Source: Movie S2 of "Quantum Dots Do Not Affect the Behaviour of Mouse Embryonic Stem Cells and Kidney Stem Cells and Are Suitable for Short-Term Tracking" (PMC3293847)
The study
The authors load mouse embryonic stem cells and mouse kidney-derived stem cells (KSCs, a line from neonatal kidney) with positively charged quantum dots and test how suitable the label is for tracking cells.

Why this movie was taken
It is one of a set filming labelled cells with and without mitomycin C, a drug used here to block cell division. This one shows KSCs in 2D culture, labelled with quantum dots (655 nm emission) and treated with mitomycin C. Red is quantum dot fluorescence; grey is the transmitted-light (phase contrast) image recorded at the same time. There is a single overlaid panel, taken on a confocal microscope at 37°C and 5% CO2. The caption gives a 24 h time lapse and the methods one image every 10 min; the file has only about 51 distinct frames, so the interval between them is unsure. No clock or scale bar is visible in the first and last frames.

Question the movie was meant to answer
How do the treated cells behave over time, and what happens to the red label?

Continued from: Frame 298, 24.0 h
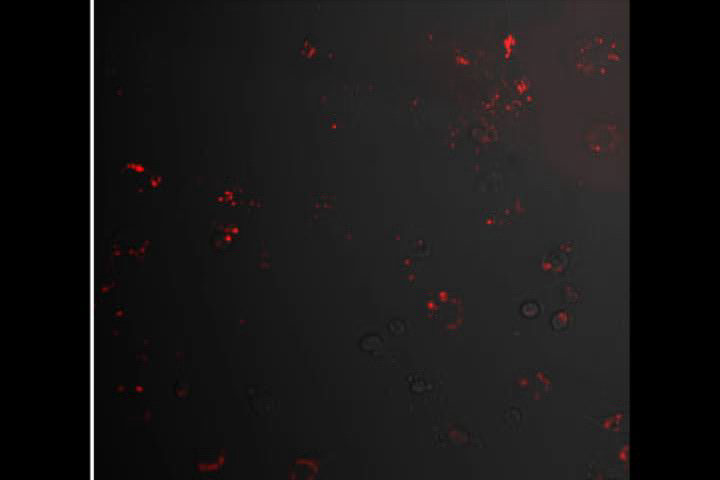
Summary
KSCs probably hold quantum dots in endosomes and lysosomes. Division would split this fixed supply between daughters. Mitomycin C should remove that dilution while leaving the cytoskeleton able to reshape cells and carry vesicles.

The cells stayed active for 24 h. At 0.0 h, loading was uneven and punctate. By 1.2–2.7 h, cells rounded and re-spread without dividing, and by 6.1 h the bright cell near the centre had migrated with its label. Vesicles repeatedly switched between clusters, arcs and rings around probable nuclei, including a ring at 18.2 h in the lower-right part of the field.

Several cells failed. One collapsed at 9.0 h and fragmented by 10.9–12.4 h, probably by apoptosis. Three compact cells abruptly lost roughly half their phase contrast and stayed as pale outlines: an unlabelled round cell at 6.5 h, the early blebbing cell at 10.9 h, and the second collapsed cell at 22.5 h. These probably ruptured. A thin cell contracted by 22.5 h. At 24.0 h, label remained mostly punctate, with no clear division seen.

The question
The movie answers this partly. Treated KSCs remain motile and change shape throughout, some die or appear stressed, and no clear division appears, whereas the untreated companion movie shows KSCs rounding and dividing. Most label stays punctate and moves with cells: the long-ringed cell kept its signal without clear decline until about 22 h. Apparent uptake at 12.4 h looked more like overlap by 13.8 h, and the spot lost from the spindle cell by 16.7 h was dimly visible again at 23.0 h, so transfer is not shown. The exception is two rounded cells at right, which lost most of their label without dividing. In other work, mitomycin C almost prevented label loss in mouse fibroblasts but not in embryonic stem cells, where dots were degraded or excreted (PMC2876065); these KSCs look more like the fibroblasts. Total retention cannot be measured, because cells cross the field edges, vesicles change focus and outlines are faint. Death also cannot be assigned to mitomycin C from one field per condition.

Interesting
1. Two compact, rounded cells at right fade steadily between 6.5 and 24.0 h, one to almost nothing and the other to about a quarter, while staying in place with unchanged phase contrast. Their label may be exported, quenched, degraded or lifted out of the optical section. Confidence in the dimming is high, but low in its cause. Z-stacks, a lysosomal pH probe and dot measurements in the medium would help.

2. The cell that blebbed at 4.1 h stays refractile for about six hours, then pales within one frame interval at 10.4–10.9 h and never changes again. The same step at 6.5 h and 22.5 h in other cells suggests late membrane rupture, perhaps secondary necrosis after apoptosis. Confidence in the sudden step is high, but only moderate in rupture. Annexin V, a caspase-3 reporter and a membrane-impermeant dye would test this.

3. Near the lower edge, a small labelled body is reached at 9.9 h by a cell with ringed vesicles and is not seen separately again. A living cell may have engulfed a dying one, which would transfer label without division, or the body may simply lie hidden. Confidence in the meeting is moderate, but low in engulfment. Two-colour labelling of mixed cells would distinguish these.

